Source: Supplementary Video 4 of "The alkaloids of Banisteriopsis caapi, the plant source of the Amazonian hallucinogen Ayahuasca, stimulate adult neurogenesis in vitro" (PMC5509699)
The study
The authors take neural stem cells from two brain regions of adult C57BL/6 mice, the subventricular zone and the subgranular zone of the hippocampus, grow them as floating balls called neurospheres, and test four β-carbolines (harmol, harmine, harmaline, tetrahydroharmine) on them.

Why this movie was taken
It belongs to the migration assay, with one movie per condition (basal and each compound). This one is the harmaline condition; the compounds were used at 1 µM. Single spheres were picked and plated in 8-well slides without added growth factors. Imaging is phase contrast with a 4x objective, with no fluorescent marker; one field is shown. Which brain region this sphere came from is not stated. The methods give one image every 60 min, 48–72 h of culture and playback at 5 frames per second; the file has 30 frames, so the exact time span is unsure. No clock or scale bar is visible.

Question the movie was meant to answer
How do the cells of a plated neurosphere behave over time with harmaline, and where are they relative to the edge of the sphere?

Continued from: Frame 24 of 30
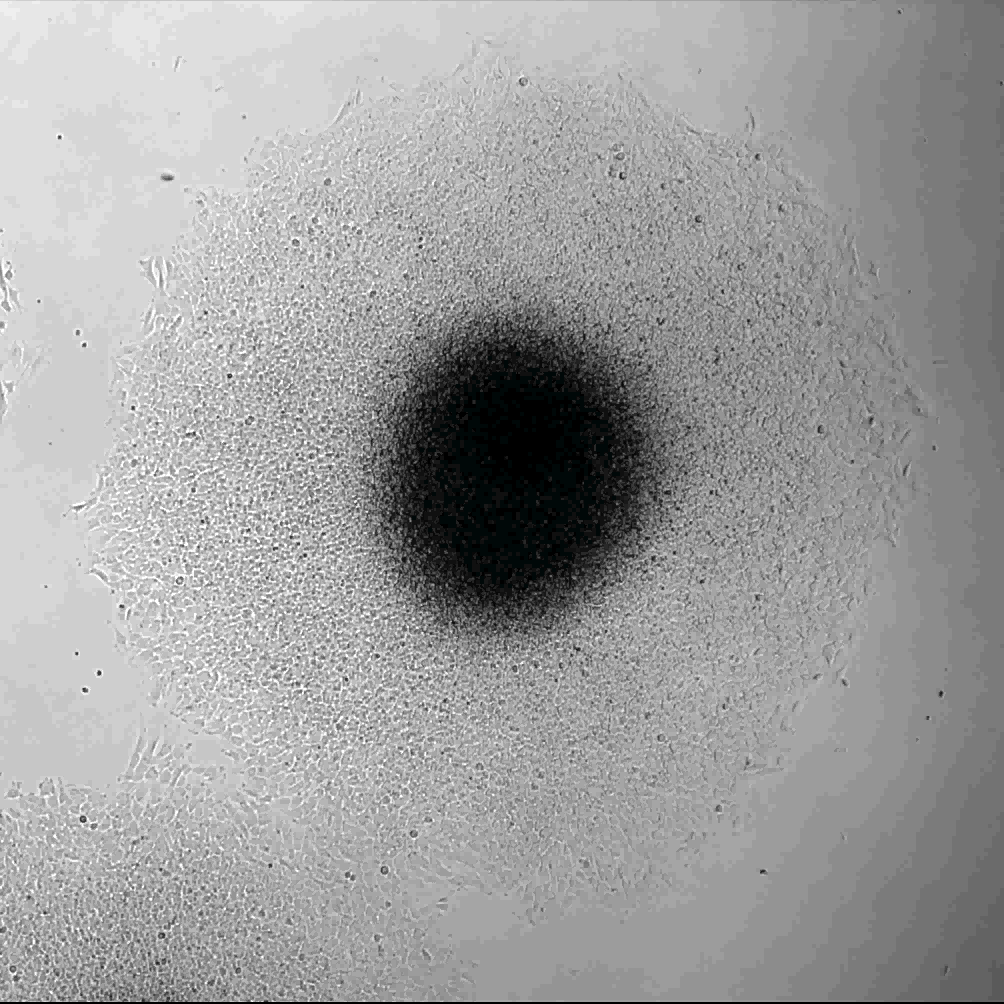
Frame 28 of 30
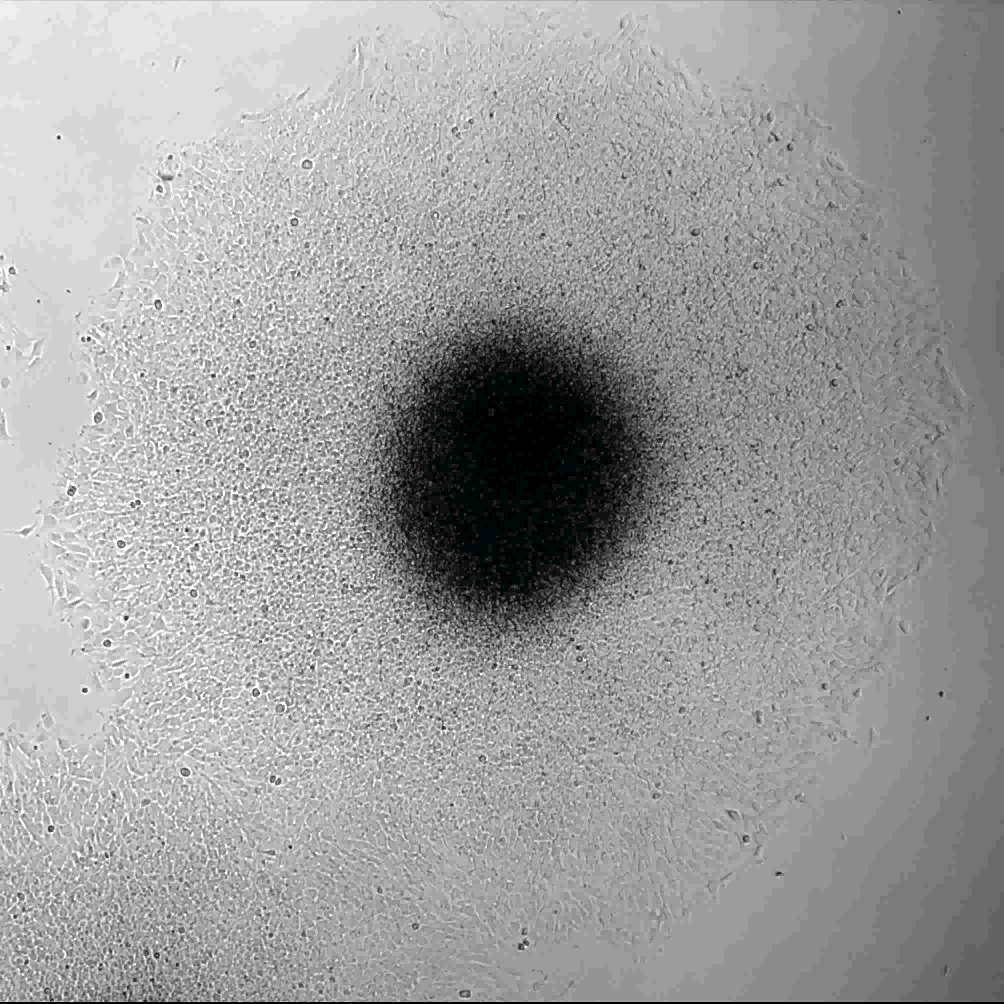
The neurosphere's sheet keeps crawling outward at nearly the same pace, adding a little over a fifth to its footprint, while the opaque core goes on narrowing very slowly, by about 3% across. The mound may still be giving up cells, and may also be losing height unseen, but so small a change cannot show that it supplies all the new area; spreading of collar cells and some division could contribute more than I allowed.

Where the two sheets joined, the seam widens as the open notches fill from both sides. Cells there lie elongated in loosely aligned streams, unlike the cobblestone deeper in the collar. This would fit neighbours sharing tension through new contacts and steering one another along the layer, though tracks are needed to show their direction.

At the margin facing the isolated group, cells are larger and small gaps open between them, so contacts are probably loosening at the thin edge. A pointed cell at the rim's tip stretches away from the sheet in frame 25, stands free in frame 26, and then extends branches again just ahead of the front. A leader-like cell can thus let go and stay close, but nearly all others remain within the sheet. More rounded cells appear near this margin; division and death remain indistinguishable.

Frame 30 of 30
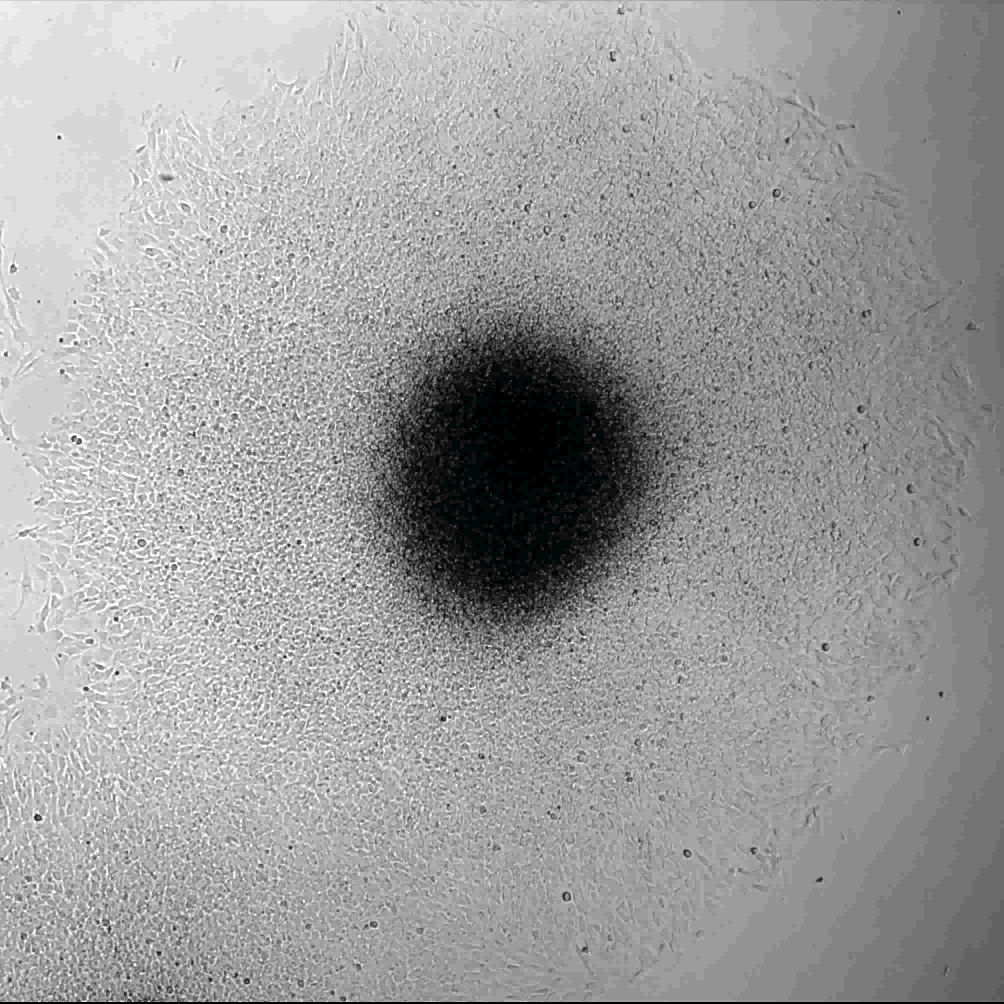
The neurosphere ends the movie still spreading as a connected sheet, its footprint growing by roughly a tenth in two frames while the opaque core keeps its width. The front has not visibly stalled, and part of it now reaches the limit of the field, so outgrowth probably continues past the last frame.

Toward the isolated group, elongated sheet cells reach the branched cell that sat ahead of the rim, so its separation was brief. The isolated cells also lengthen toward the sheet and nearly touch it. The open notch beside the neighbouring aggregate narrows from both sides as the fronts fill it.

Many rounded bodies in the collar change between frames and a few lie in pairs, which favours division for some, though moving dead cells remain possible. One stationary particle is overtaken by the rim, so my frame 12 idea of pushing or dragging applies only to loose debris.

The wide collar lies well beyond the original sphere edge and its cells have not left the sheet, but many cells remain in the opaque core, which still covers about the original footprint. Whether harmaline hastened this requires the basal movie.

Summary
The neurosphere behaves as a store of cells that empties into a flat, connected sheet. At frame 1 it is a compact, opaque ball. By frame 3 its rim cells have attached, and outgrowth is fastest through frame 5, as the ball flattens too quickly for division alone. From about frame 8 to frame 30 the edge advances at a nearly steady pace, about 4% of the original sphere diameter per frame. Overall the sheet's diameter grows roughly three and a half fold, over about 29 h if frames are hourly. Descent from the mound, cell flattening and some division probably supply it, but their shares are unknown.

Integrin-based grip and cell-cell junctions probably drive and hold the sheet, with leader-like points lasting or recurring at its rim. The sheet takes in a lone cell around frames 12–13, and briefly loses one near frame 26. Around frame 22 it meets the neighbouring aggregate's sheet, and the two merge by frame 24. The opaque core first widens as the ball slumps, then narrows slowly from about frame 10, by about 12%, ending near the original sphere's width with many cells still inside.

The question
With harmaline present, cells leave the sphere promptly, in all directions, and almost entirely as a continuous sheet. They are outside the original edge by frame 3 and form a broad collar by frame 16. At frame 30 the front lies about 1.3 original sphere diameters beyond that edge, without a visible stall. Packed cells stay around the core, larger and more elongated cells occupy the margin, and few travel alone.

The study's basal movie also shows a connected sheet, so cohesion is not peculiar to harmaline. Its sphere starts more slowly and its front ends about 1.1 original diameters out; the dark mound itself nearly doubles in width, leaving a thin collar about 0.65 diameters wide, against about 1.25 here. This fits faster transfer of cells into a thin layer with harmaline, but does not prove it: there is one sphere per condition, the basal one is about a fifth smaller, has no attached fringe at frame 1, and has no neighbouring aggregate in view. Matched spheres and replicates are needed. Cell identity and single-cell paths are also unresolved.

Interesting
First, the edge keeps a near-constant speed while the core narrows only slowly. This could mean that rim crawling, more than pressure from the mound, sets the pace. I am fairly sure of the pattern but not of the cause. Confocal height measurements, EdU labelling and a division blocker would separate supply from proliferation.

Second, the cells form a cobblestone sheet, whereas neuroblasts from mouse subventricular-zone neurospheres have been seen to scatter singly, or to form chains in an electric field that raises N-cadherin [PMC4333314]. The collar may be mainly progenitors or astroglia. I am sure of the cohesion but unsure of the identity. Nestin, GFAP, doublecortin and N-cadherin staining, plus N-cadherin blockade, would test this.

Third, the two sheets merge without visible recoil or a dense ridge, and cells along the seam then align in streams (frames 24–28). New junctions may pass tension between the sheets. The merging is clear, but the mechanism is a guess. Differently labelled spheres, with tracking and traction-force imaging, would show whether the cells mix, stop or steer one another.

